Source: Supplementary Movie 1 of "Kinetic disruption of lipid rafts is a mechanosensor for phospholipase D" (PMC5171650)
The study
The authors use super-resolution imaging of C2C12 mouse myoblasts to study cholesterol-rich lipid rafts in the plasma membrane, and ask whether mechanical force on the membrane can act on phospholipase D2 through them.

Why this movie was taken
It is part of the basic description of rafts in live cells, with no raft-disrupting drug added. The membrane lipid GM1, used as the raft marker, is labelled with fluorescent cholera toxin B. Imaging is by STORM: each green dot is a computed position of a blinking fluorophore, not a direct picture of a whole raft, so dots can also come and go through blinking. Single panel. Raw images were taken at 200 per second, with about 12 localizations per frame on average; each movie frame overlays three 0.25 s windows (0.75 s in total). The real-time step between movie frames is not clearly stated, many file frames are repeats, and no clock is printed. Scale bar 2 µm.

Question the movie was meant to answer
How is the GM1 label distributed in the live membrane, and what, if anything, happens to its position and grouping over time?

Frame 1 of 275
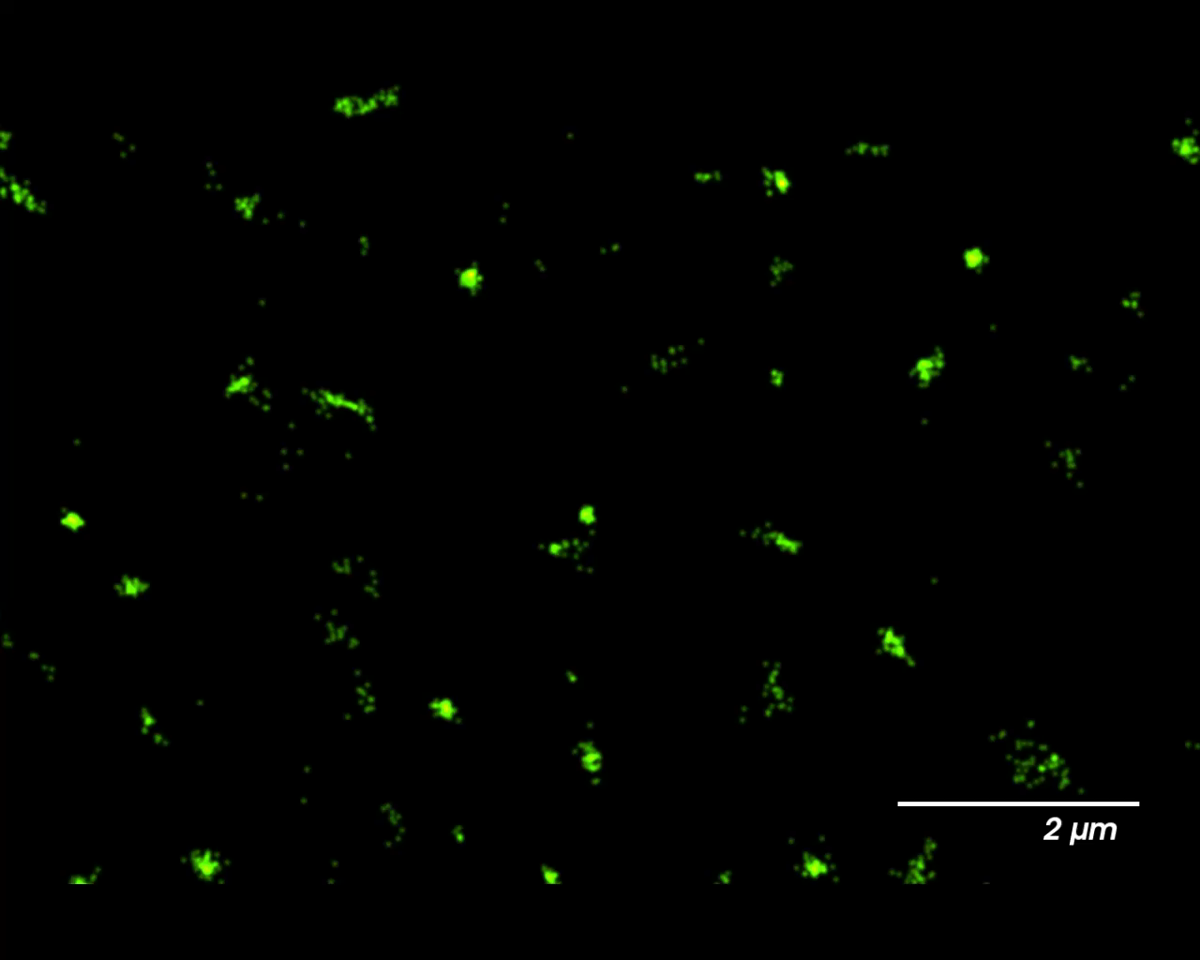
The myoblast's plasma membrane is holding its labelled GM1 in discrete patches rather than spreading it evenly: localizations pile up in nearly forty groups, with only stray dots in the wide gaps between them. GM1 is a glycolipid of the outer leaflet, whose saturated forms pack with cholesterol into nanodomains in other cells (PMC8209009). Such domains can hold palmitoylated proteins, and the authors ask whether they hold phospholipase D2 away from its substrate until force disturbs them. No drug is present here, so this is the resting arrangement.

The groups already differ. Some are compact, roughly 100 to 250 nm across, while others are loose scatters or streaks of 500 nm or more. Because the frame pools 0.75 s, a compact group probably marks a domain that stayed nearly still, and a streak either one that drifted during the window or a truly elongated domain; a single frame cannot separate these. Repeated blinking of the same fluorophores can itself draw a cluster (PMC3288038), so a group could be as little as one labelled toxin complex, and dark gaps may contain unlabelled or undetected GM1. Cholera toxin B binds up to five GM1 molecules and enlarges GM1 domains in other cells (PMC8209009). Later frames can test whether groups persist, move or merge.

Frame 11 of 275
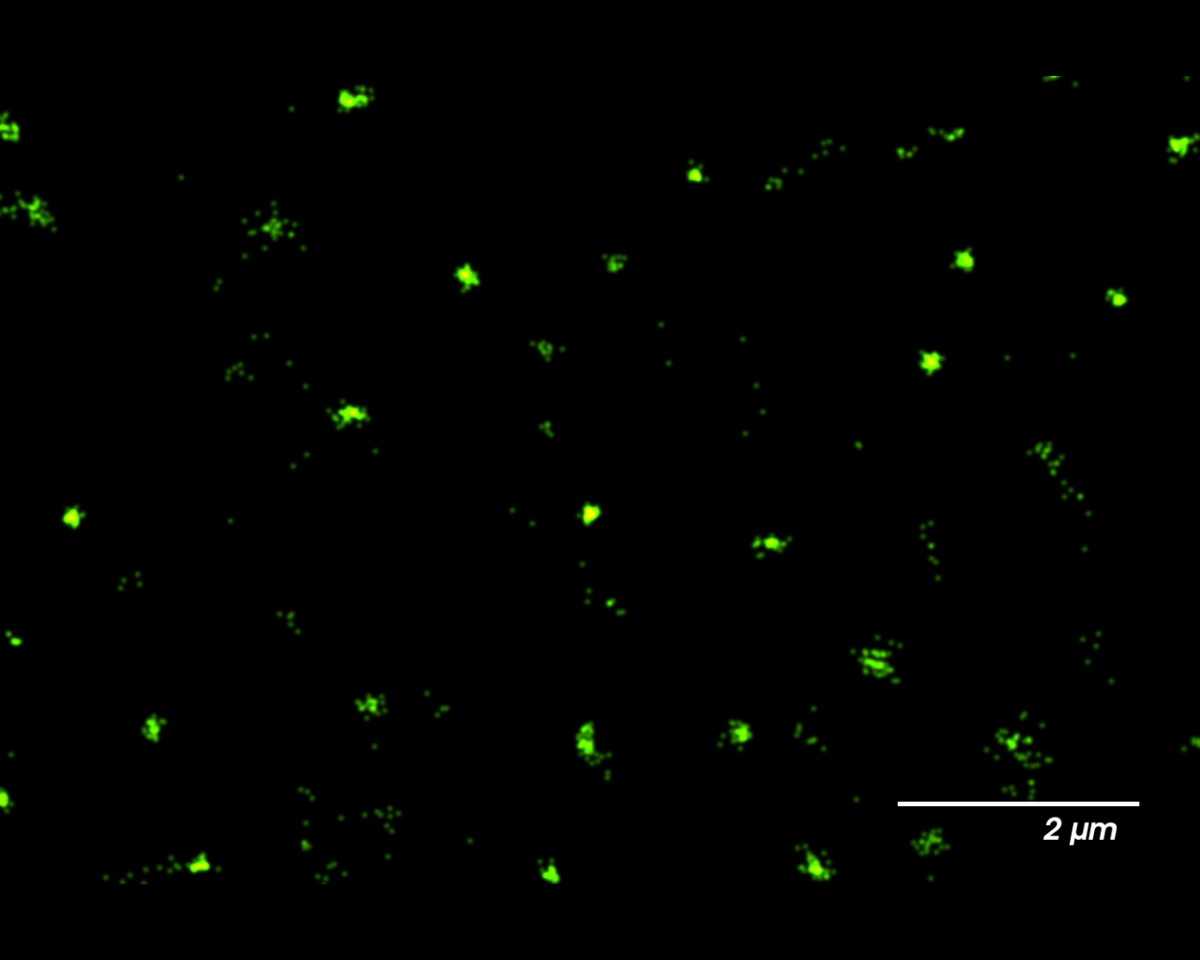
The myoblast's membrane keeps many GM1 domains nearly in place while others move or change how tightly they are grouped. About ten compact groups stay within roughly 100 nm of where they began, so they are probably confined, perhaps by cortical actin, by anchored proteins or in membrane pits; this label cannot say which. Because neighbours move by different amounts, whole-field drift is not the cause.

Several streaks have become compact, which favours temporary motion over fixed elongated domains. One loose scatter gives way to a tight group about 0.5 µm away that then stays put, as if a mobile domain became trapped, though a separate neighbouring group brightening is possible. The reverse also occurs: two compact groups thin to a few dots, through dispersal, bleaching or departure from the imaged membrane. One large loose patch stays loose throughout, so not every domain is tightly confined. I see no clear merger.

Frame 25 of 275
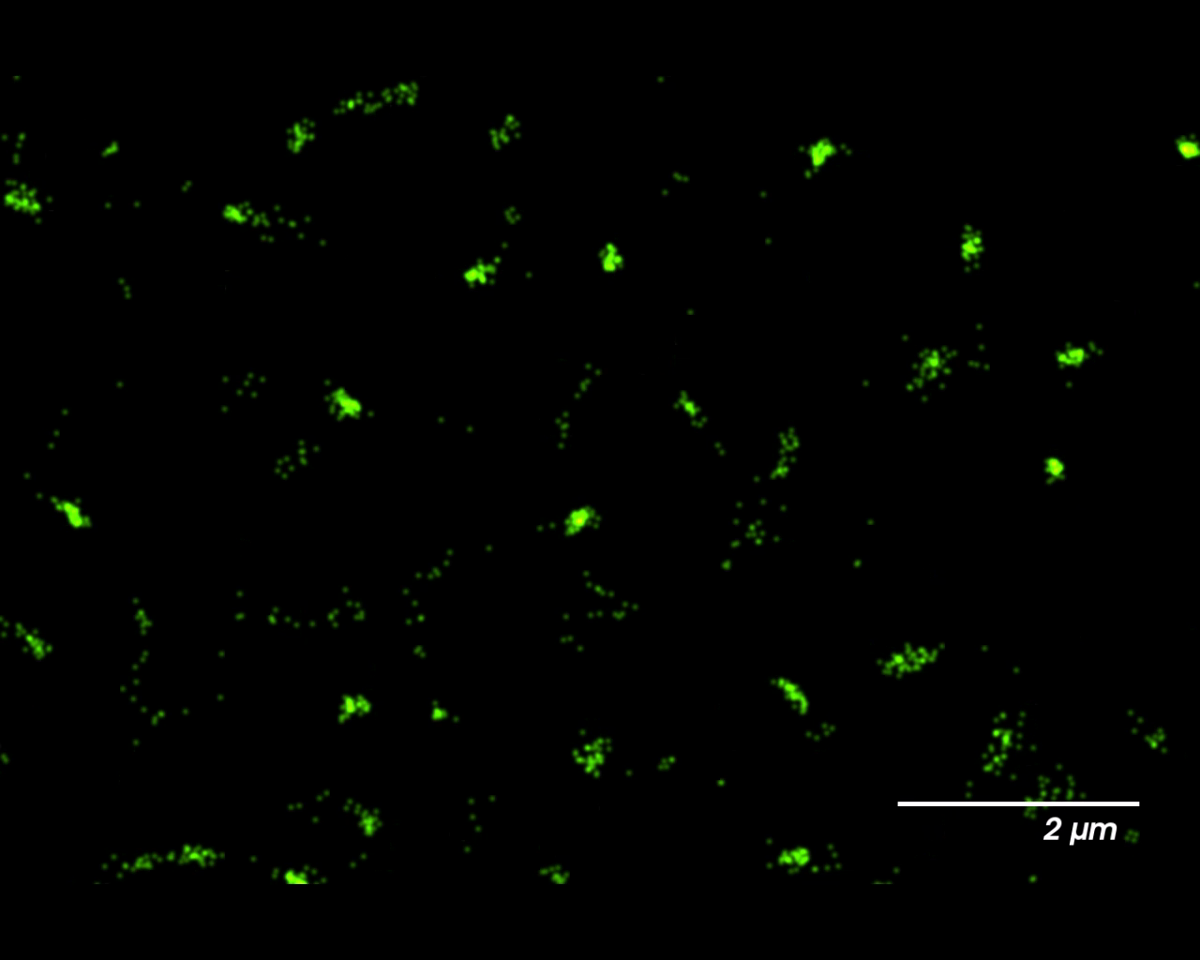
The myoblast's membrane suddenly shows many more GM1 localizations: between frames 20 and 25 the label signal rises by about half across the whole field, and loose groups become common. Such a field-wide step probably comes mainly from more fluorophores blinking or from the recording, since the drug-treated companion recording makes a similar step early on. Some groups that seem to arrive or loosen here may therefore be label that was simply undetected before.

Against that background, domains still change individually. One compact group in the lower part of the field loosens, and a streak beside it then tightens about 0.5 µm away, leaving few dots behind. Escape, drift and capture would fit, but the second site already held scattered label at the start, so two separate domains are as likely. Another long-stationary group also loosens and leaves its site nearly empty, with looser dots nearby. Several loose scatters tighten where they are, as if mobile domains settle, though more frequent blinking could look the same. Several compact groups hold their positions, which argues against whole-field drift.

Transient trapping by cortical actin, which slows cholera toxin B in other cells (PMC3325267), could explain the local changes. One group near the upper edge stretches into two parts, but splitting cannot be told from a neighbour appearing. I see no clear merger.

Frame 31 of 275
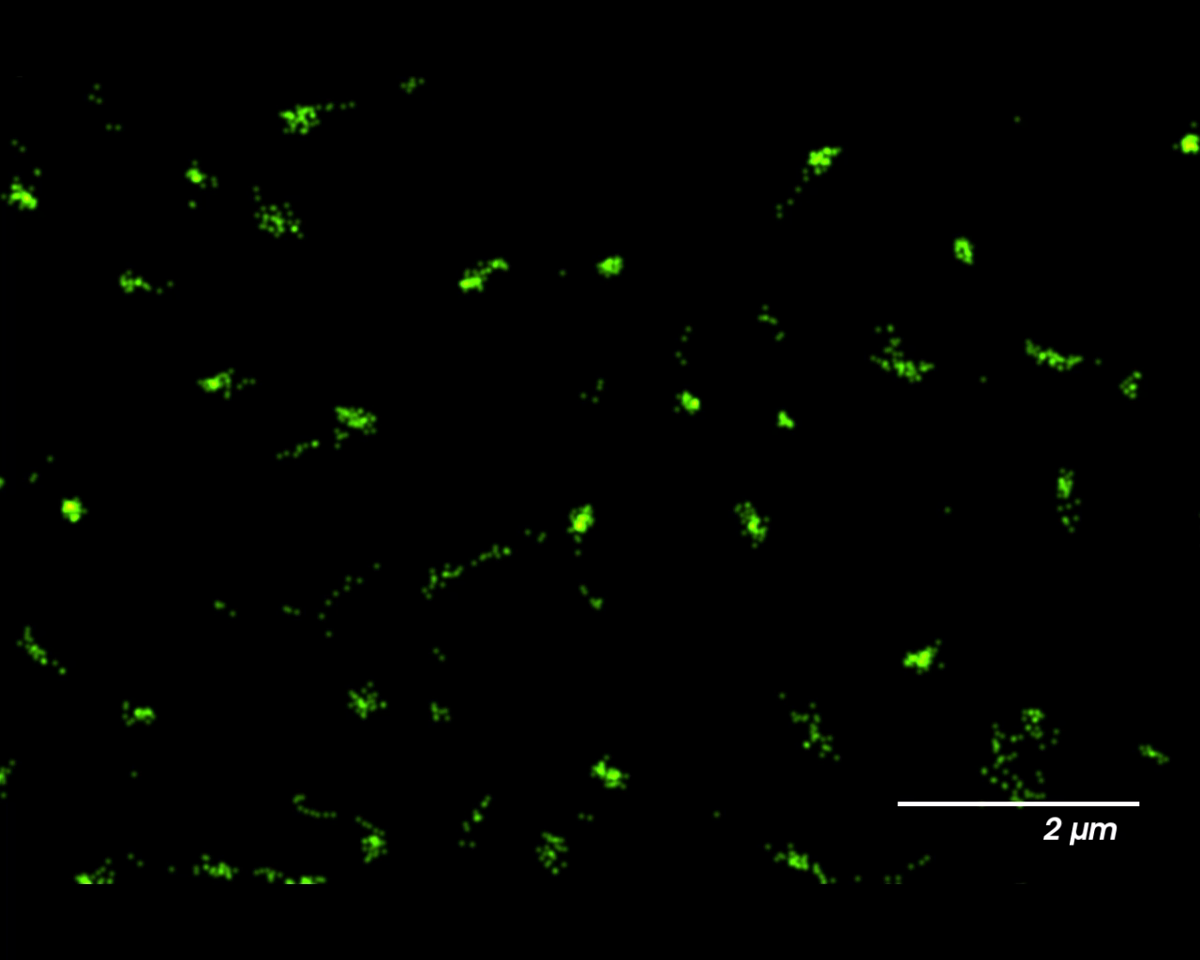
The myoblast's GM1 domains keep exchanging confined and mobile states, and both directions occur at once, so no membrane-wide trend toward assembly or dispersal appears. At the right, a compact domain loosens and then stretches to about 0.5 µm near its old site, as if its confinement were failing. Its neighbour to the upper right spreads into a streak too. Nearby, a streak and a loose scatter each tighten, and a third elongated group compacts almost in place, consistent with mobile domains being caught, though label blinking could contribute. Several groups elsewhere barely shift.

Near the centre, a sparse streak about 1 µm long recurs along much the same line beside a compact, stationary group. This weakens my view that streaks are only brief transit: a domain may be moving back and forth along a corridor, perhaps bounded by cortical actin, or the GM1 may follow a fixed membrane feature. Another line of dots reaches a loosening group at the left, but contact alone does not show merger.

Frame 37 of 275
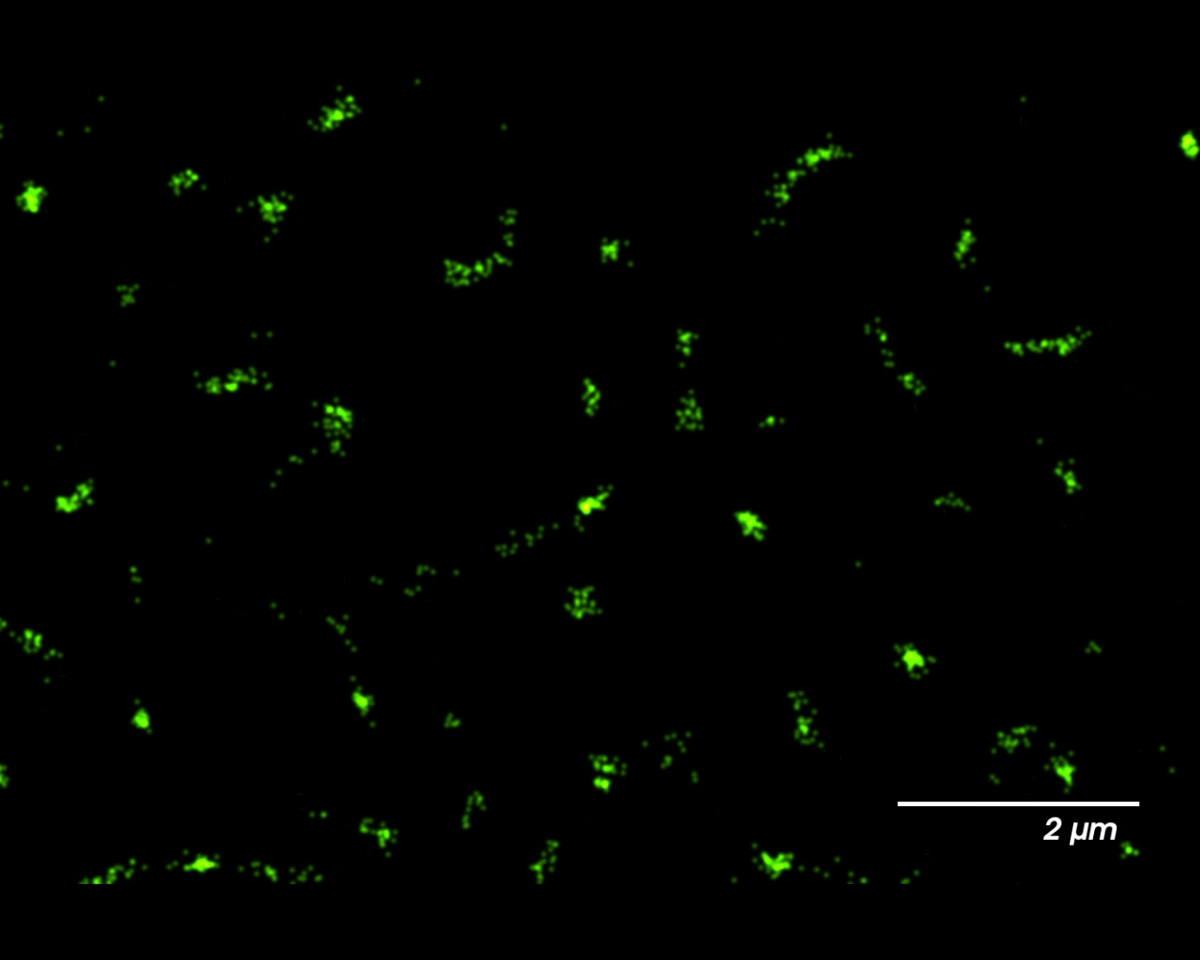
The myoblast's GM1 domains go on trading confinement for mobility, and several now move along paths that earlier frames only hinted at. At the upper right, a compact domain with a faint trail of dots opens into a curved streak almost 1 µm long along that trail, as if it were escaping along a preferred route. Near the centre, the sparse line recurs beside its stationary compact neighbour but thins. This supports a lasting corridor, perhaps bounded by cortical actin, though a fixed membrane feature remains possible.

Just above the centre, a few scattered dots gather into a second group about 0.6 µm from a compact one, which loosens. Label may be passing between two neighbouring trapping sites, but separate domains with different blinking would look alike.

The large patch at the lower right that I described as staying loose now partly condenses: its ring of dots breaks up and a tight group forms at one edge, so even that state is reversible. Other domains tighten almost in place, and no clear merger appears.

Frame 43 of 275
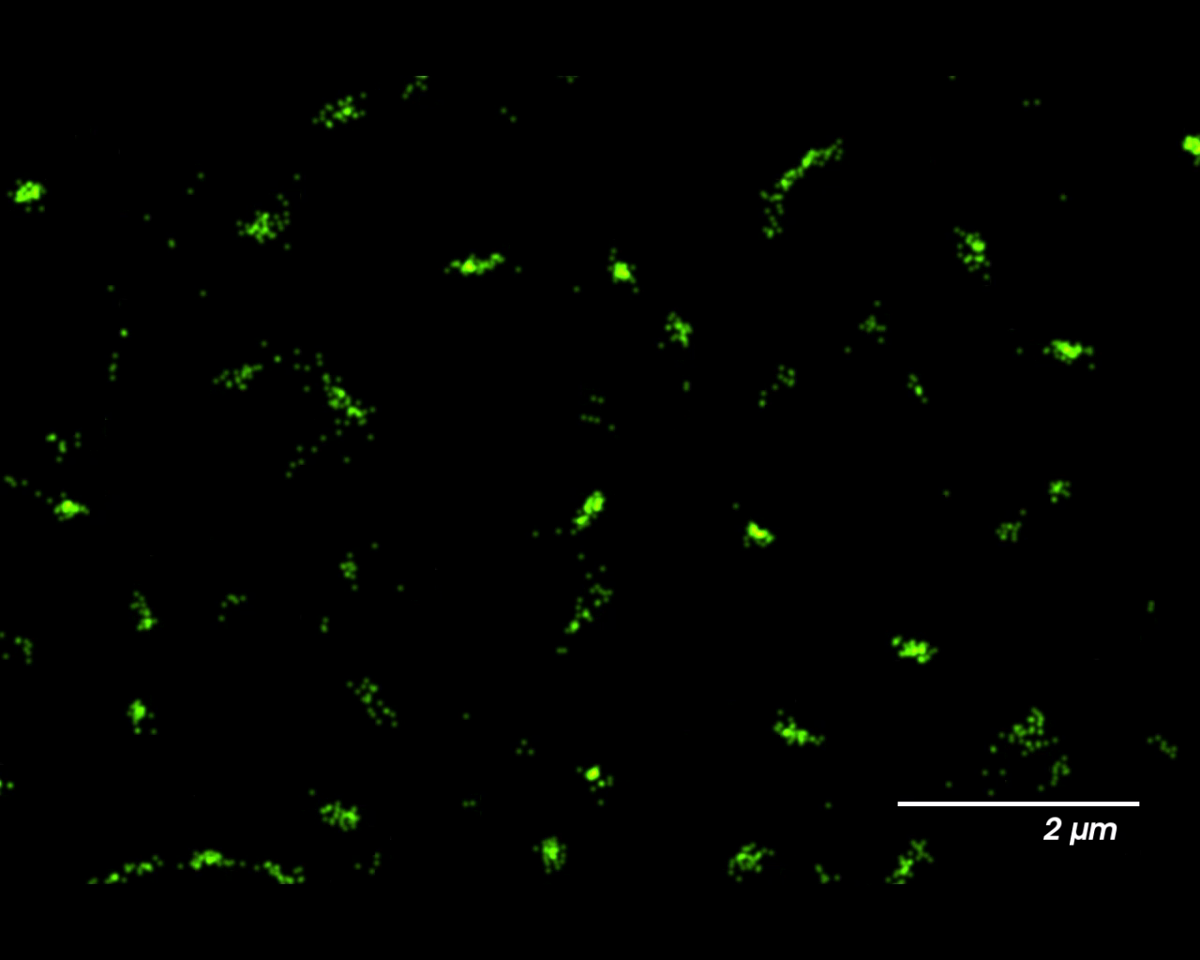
The myoblast's GM1 domains keep cycling between confined and mobile states, but the routes differ in how long they last. At the upper right, the curved streak of about 1 µm keeps its course as localizations fill in toward its lower end, so a domain probably shuttles along a bounded path or GM1 lines a fixed membrane feature. The sparse line near the centre instead almost disappears while its compact neighbour stays, so I was too confident in calling it a lasting corridor.

Just above the centre, the lower site empties as the upper first tightens, then loosens slightly, strengthening the idea of handover between traps, though blinking could mimic it.

Confinement is also renewed: the right-hand streak condenses along its own length. Meanwhile the lower-right patch loses its tight group, so that condensation was brief. A left-of-centre domain tightens, then stretches, with dots reaching toward its neighbour, but both remain distinct, so this is not a merger.

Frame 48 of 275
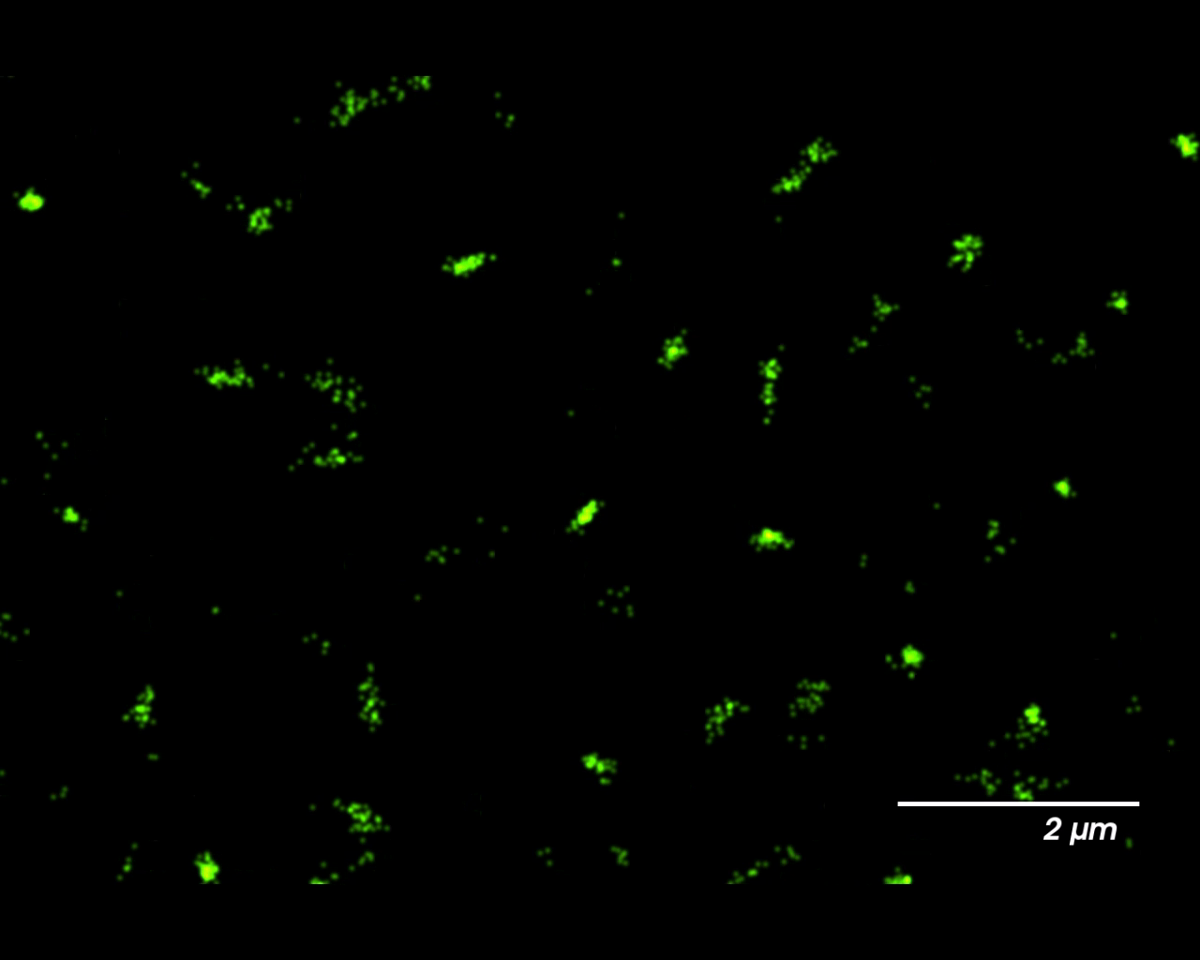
The myoblast's GM1 domains keep losing confinement, and one now appears to divide as it does so. In the lower right-centre, a compact elongated domain breaks into loose dots, then two separate groups gather about 0.7 µm apart, neither as tight as the original. This could be splitting, though a neighbour moving in or starting to blink would look similar.

Near the right edge, a compact domain stretches sideways as a small group appears about 0.6 µm up and to the right. That group tightens while the old site thins. Escape and recapture would fit, but the upper site already held its own compact group around frame 11 while the lower was nearly empty, so two separate sites lighting up at different times are as likely. Above the centre, a long-confined domain elongates, then leaves only a few dots, so it dispersed, left or stopped blinking.

The curved streak at the upper right loses its lower end, so that path is also less lasting than I suggested. The lower-right patch condenses again, suggesting a recurrent trapping site, while the centre-right domain barely moves. I see no clear merger.

